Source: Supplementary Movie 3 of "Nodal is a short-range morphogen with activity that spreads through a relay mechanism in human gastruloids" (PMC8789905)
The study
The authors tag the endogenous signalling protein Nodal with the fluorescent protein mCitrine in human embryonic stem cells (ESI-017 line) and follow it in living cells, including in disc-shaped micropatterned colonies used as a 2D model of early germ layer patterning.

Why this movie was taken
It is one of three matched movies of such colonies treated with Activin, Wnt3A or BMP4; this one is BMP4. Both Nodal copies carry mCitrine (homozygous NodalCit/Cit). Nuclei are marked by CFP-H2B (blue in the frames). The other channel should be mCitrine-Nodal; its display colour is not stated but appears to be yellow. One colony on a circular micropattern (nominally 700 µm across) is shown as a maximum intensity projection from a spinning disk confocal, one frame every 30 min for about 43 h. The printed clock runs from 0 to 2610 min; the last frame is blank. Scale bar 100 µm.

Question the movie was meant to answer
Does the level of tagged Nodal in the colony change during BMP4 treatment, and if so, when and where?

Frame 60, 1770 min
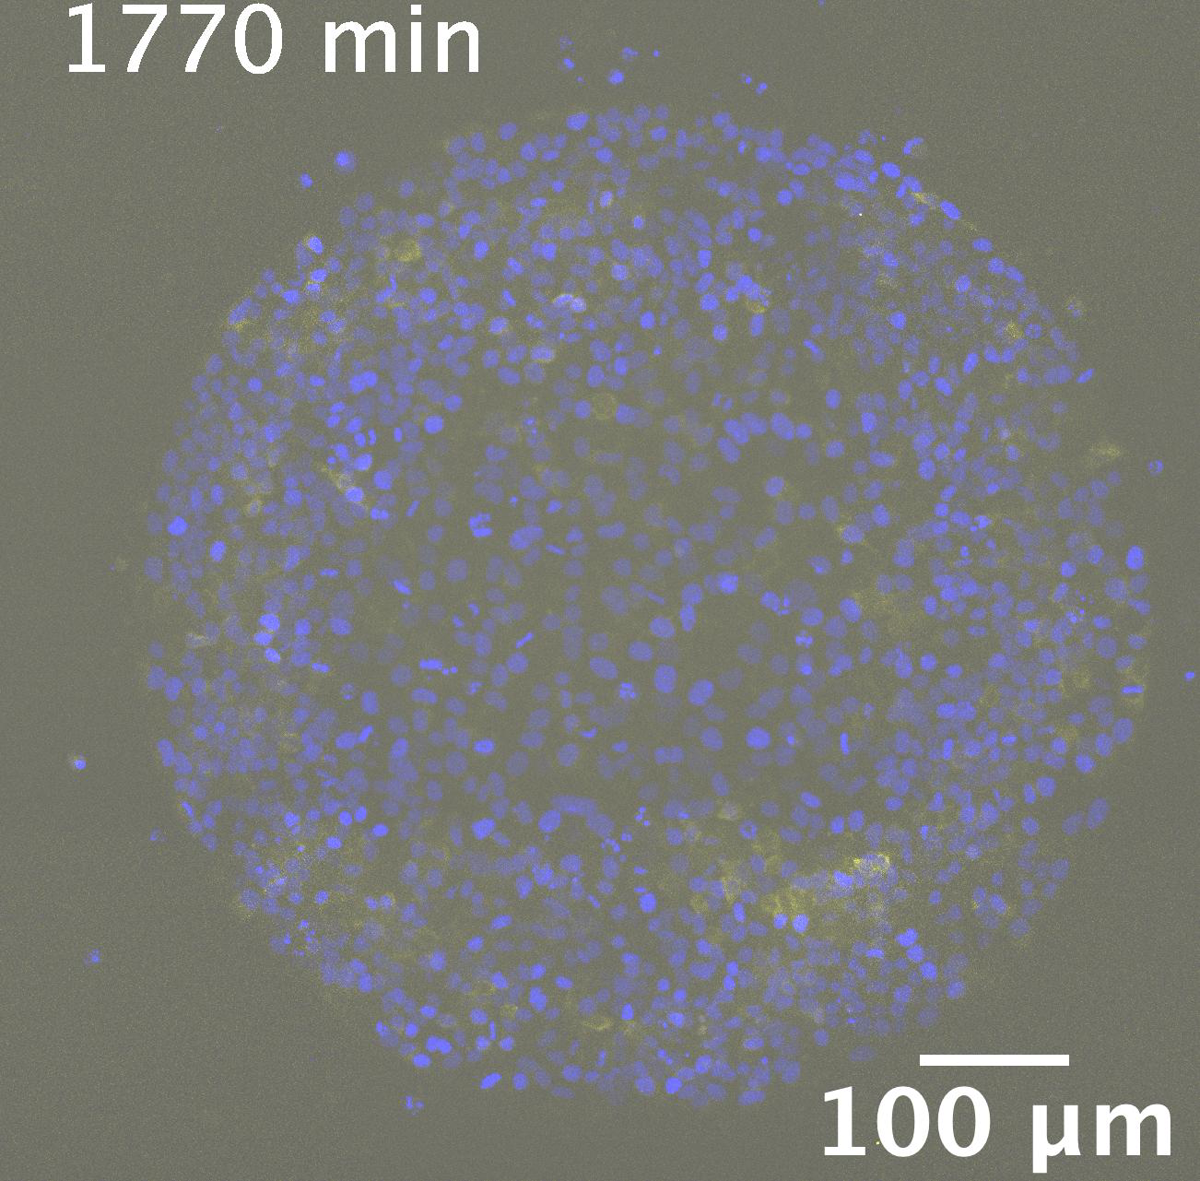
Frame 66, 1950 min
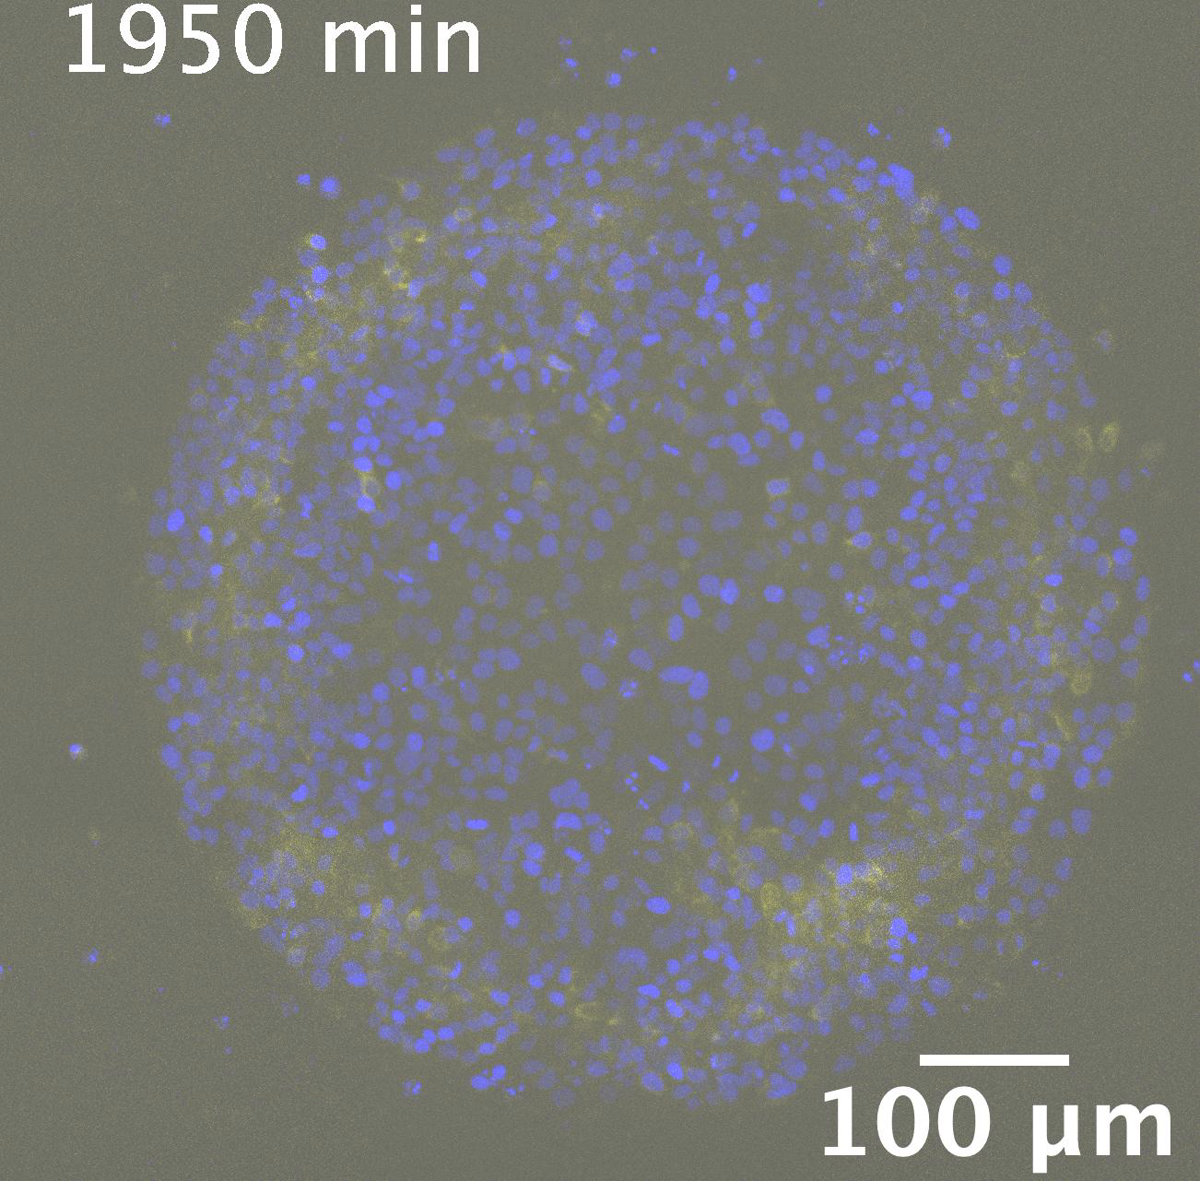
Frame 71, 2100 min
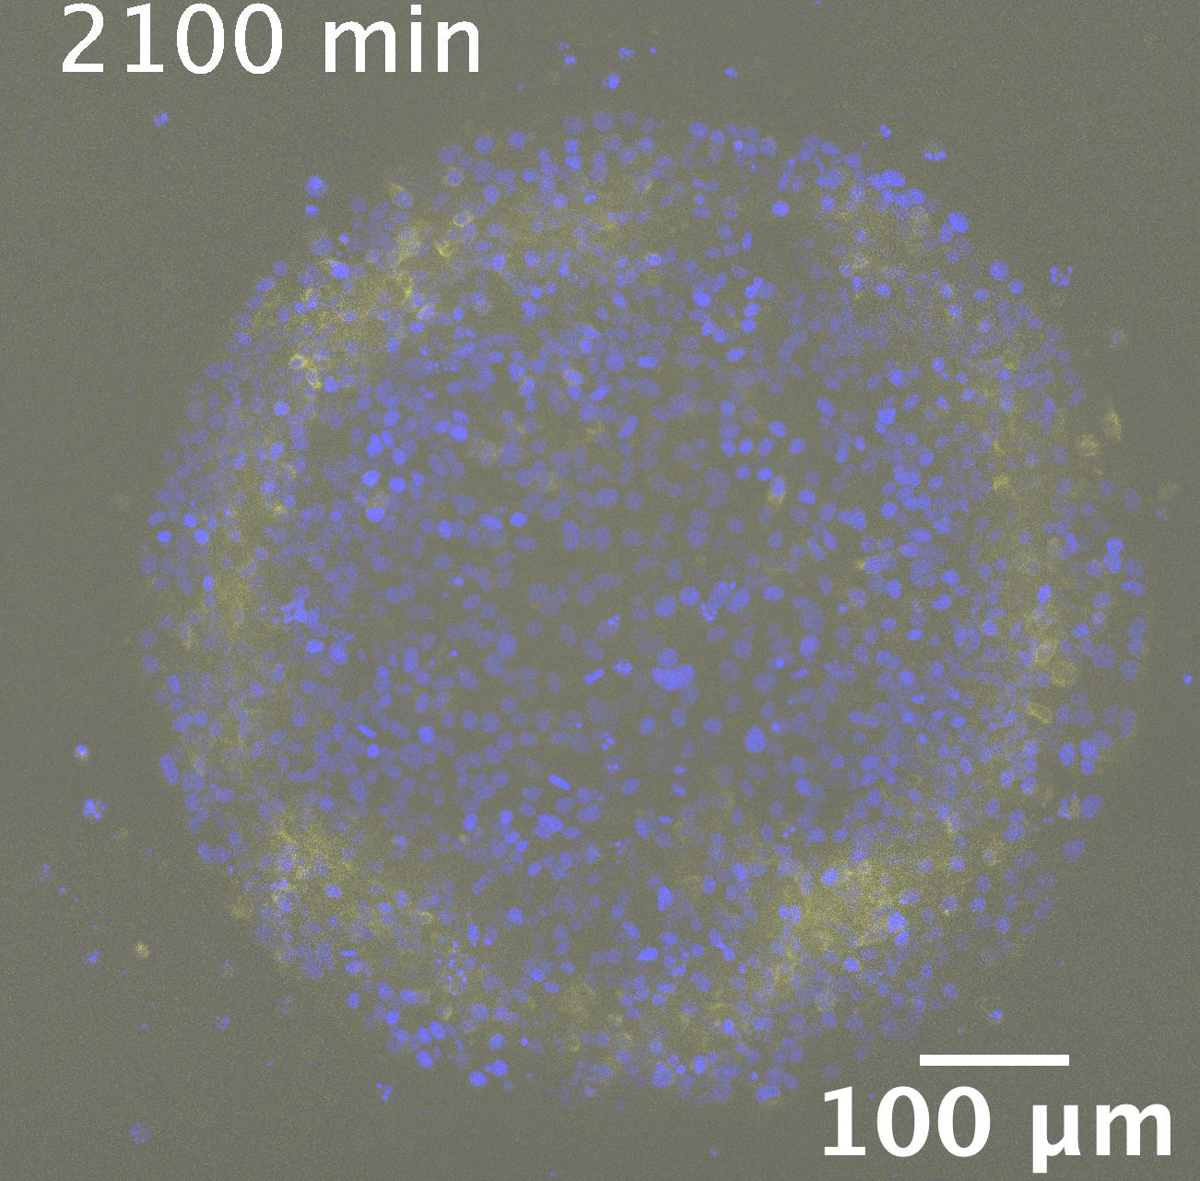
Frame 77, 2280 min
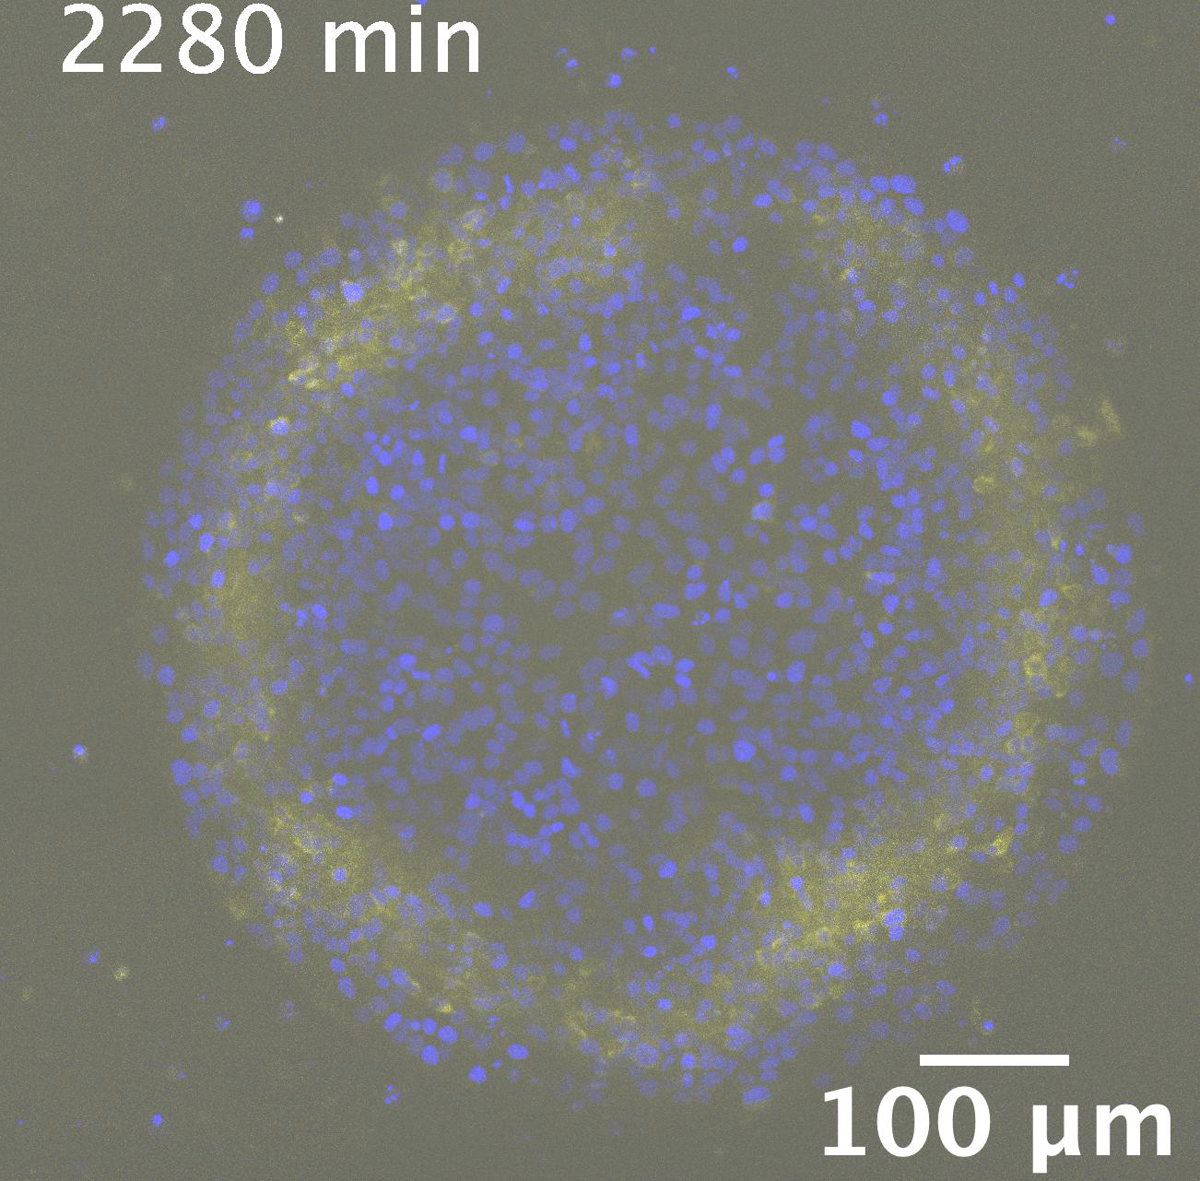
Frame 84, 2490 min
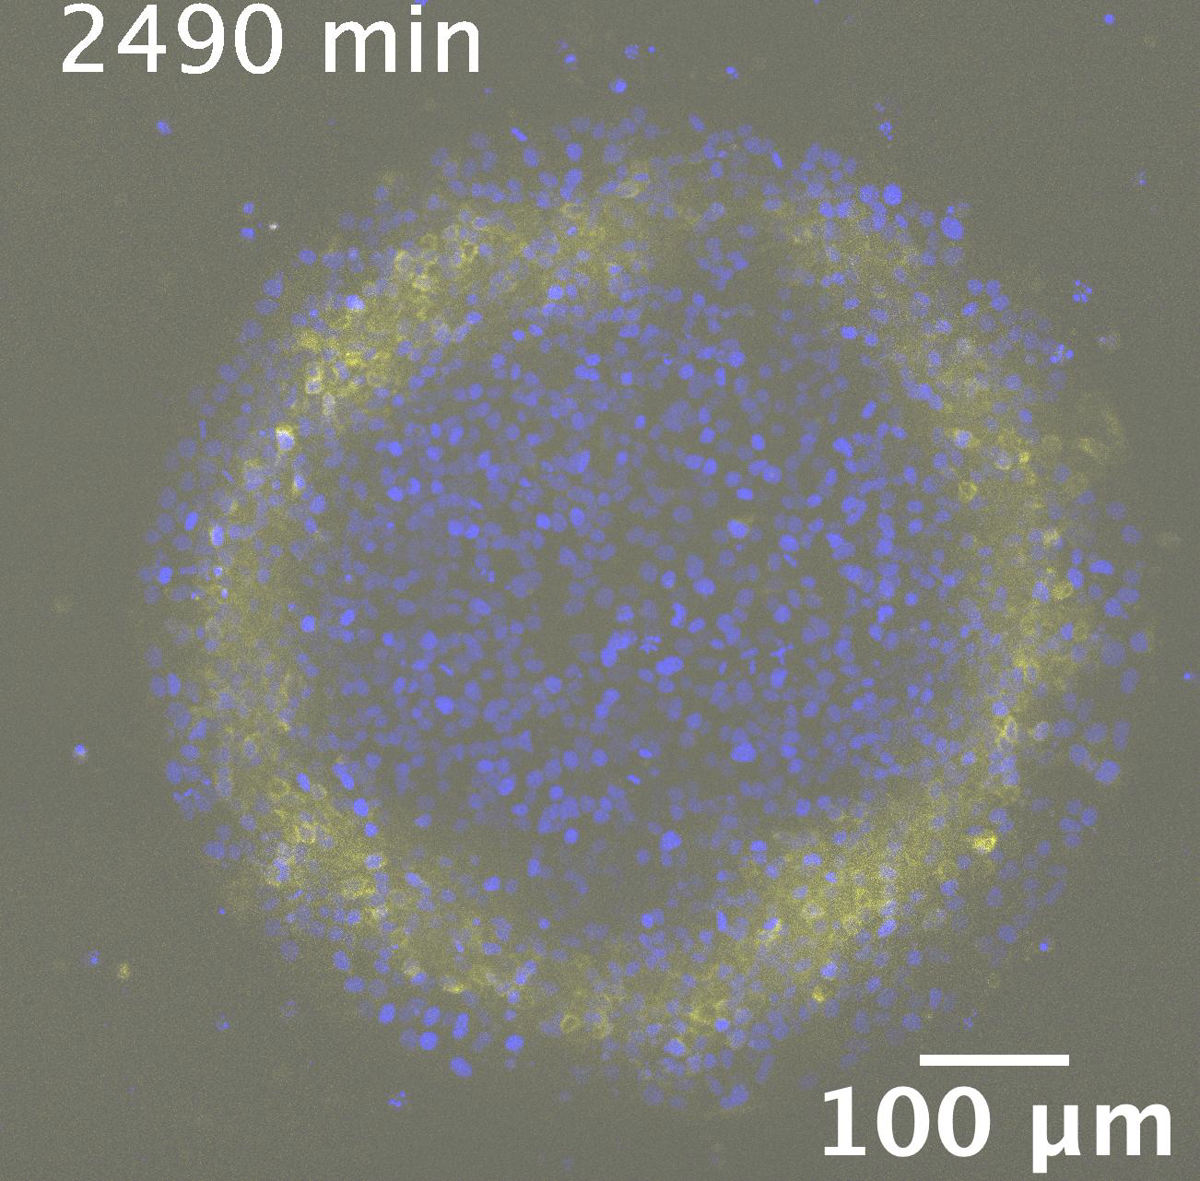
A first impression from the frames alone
One interior cell carries Nodal for about 13 h without recruiting neighbours, then enters division. A positive cell right of centre can be followed by position from about 1770 to 2580 min while the surrounding centre fades. No patch grows around it and no graded halo is visible. At 2580 min its chromatin separates, so it is viable. If Nodal relayed freely from cell to cell, a lasting source should eventually induce producers next to it. Possible explanations are too low a dose, Lefty, missing Wnt input, retained rather than secreted Nodal, or neighbours that respond without producing. It contrasts with the outer zone, where positive cells sit within growing patches, and so suggests that competence depends on position.

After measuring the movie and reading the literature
A lone interior Nodal cell fades, then divides
In one BMP4-treated human stem cell colony, a single interior cell carrying the signal protein Nodal can be followed for about 16 hours without a visibly Nodal-positive neighbour appearing, but it is a fading straggler of a weak, short-lived Nodal rise across the whole centre rather than a lasting source.

What cannot be shown comes first. The claim that Nodal fails to relay from this cell needs proof that it secretes Nodal and a readout of its neighbours' response; the movie has neither. My test of whether lonelier interior cells lose Nodal sooner did not support it: one of two overlapping sets went significantly the other way (rho -0.72, n=10), the other was flat (n=14). I have withdrawn mutual support as the leading cause.

The cell itself is real. One nucleus wrapped in yellow can be followed from about 1620 to 2580 min, drifting smoothly into metaphase and anaphase. Its signal doubles between 1770 and 2190 min, then falls by about half, starting about six hours before division. So it carries Nodal, but is not a steady source. At its peak, none of 16 neighbour-sized areas around it exceeds ordinary interior scatter, and annuli show no upward trend. Nodal too faint for this compressed display would be missed.

The cell is also not exceptional. The centre as a whole rises weakly and then falls, while the ring keeps rising. In each of six selection frames, every interior spot lost at least half its peak or vanished by the end: 5 of 5 to 8 of 8, overlapping sets from one colony. Ring spots did so in 10 of 77 to 17 of 33. Dimming of the area around spots is regional, since random interior positions dim as well. One late interior spot appears at 2550 min against this trend; its condensed nucleus suggests a dying cell.

The simplest account is a weak interior pulse that is shut down regionally, with this cell a straggler. The paper plots much of this: a faint interior signal in Fig. 1c and lower central Nodal RNA at 42 h in wild-type colonies (Supp. Fig. 8b), although fixed tagged-Nodal protein shows no clear central fall (Supp. Fig. 8c). The cause is inferred. Lefty is plausible, because interior Nodal is higher without it (Fig. 6b); low central Wnt is another candidate (Fig. 5c). Neighbours may well be responding unseen, since by 42 h pSmad2/3 extends further inward than Nodal RNA.

The contrast with outer cells that recruit is weak: ring surroundings were richer from the start, and the later interior values overlap the ring's. The Activin and Wnt3A movies cannot test it. I found no description of isolated interior producers in the paper. What remains new is small: one tracked cell, one colony. A live Smad reporter around such cells, in normal and Lefty-deficient colonies, would decide between no response and response without production.

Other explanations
1. Neighbours respond without visible production (about 40%, compatible with the main reading). FOR: by 42 h pSmad2/3 is high from about 100-150 µm from the centre while Nodal RNA there is low (Fig. 5b; Supp. Fig. 8a,b); this cell lies at about 90-130 µm. AGAINST: no Smad readout in the movie, and those are other colonies.
2. Dose too low or protein retained (about 25%). FOR: perinuclear ring, peak about 12 levels above background against a ring 21 px mean of 13 (median) to 22 (90th percentile) in the same frame. AGAINST: Nodal is secreted to touching cells in coculture (Fig. 2d,e).
3. Recruitment that depends on position, as the first reader proposed (about 25%). FOR: annuli near ring spots gained 0.8-2.6 levels more than matched positions; near interior spots -0.4 to +1.0. AGAINST: interior f62 values (+0.66, +0.97) overlap the ring range, ring surroundings were already 1.1-2.5 levels richer at the start, and 94-99% of random ring boxes brighten.
4. Loss of mutual support (about 20%). FOR: in the paper, senders beside Nodal-null cells lose Nodal RNA (text). AGAINST: the isolation test above; neighbours here are Nodal-competent.
5. Bleaching or focus (<5%): ring rises in the same frames, off-colony flat, H2B stays bright.
6. Autofluorescence or dying cell (<5%): it divides.
7. Several cells through one spot (<3%): continuous track.
8. Dilution by division (<5%): fade precedes mitosis.

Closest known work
Nearest, opened: PMC8789905 (source). Same: same movie, Nodal reaching only touching cells, relay, central Nodal RNA lower at 42 h, pSmad2/3 further inward than Nodal RNA. Left as new: only single-cell tracking of interior producers in one colony, with no visible recruitment by one cell.
PMC6814242 (opened, keyword passages): NODAL activity reaches the whole colony and becomes WNT-independent. Measures signalling activity, not ligand in single cells.
PMC6234031 (opened, keyword passages): transcriptional response to ACTIVIN is transient without WNT priming. Exogenous ligand, no Nodal imaging.
Search listings only, not opened: PMC5720593 (zebrafish lefty mutants, excess Nodal signalling), PMC6398983, PMC6822778.

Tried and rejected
Identity switching, autofluorescence, CFP bleed-through, bleaching, focus and division dilution: none explains it. Halo or recruited neighbour: none above scatter. Isolation test for mutual support: not supported, one of two sets opposite. Local-box dimming as evidence specific to cells: withdrawn, random boxes do the same. Ring-versus-interior recruitment: confounded. Cell origin before f50: unresolved. Activin and Wnt3A movies: cannot test. Literature searches gave no paper on isolated interior producers. Not possible here: secretion, Smad response, Lefty, Wnt, other BMP4 colonies.

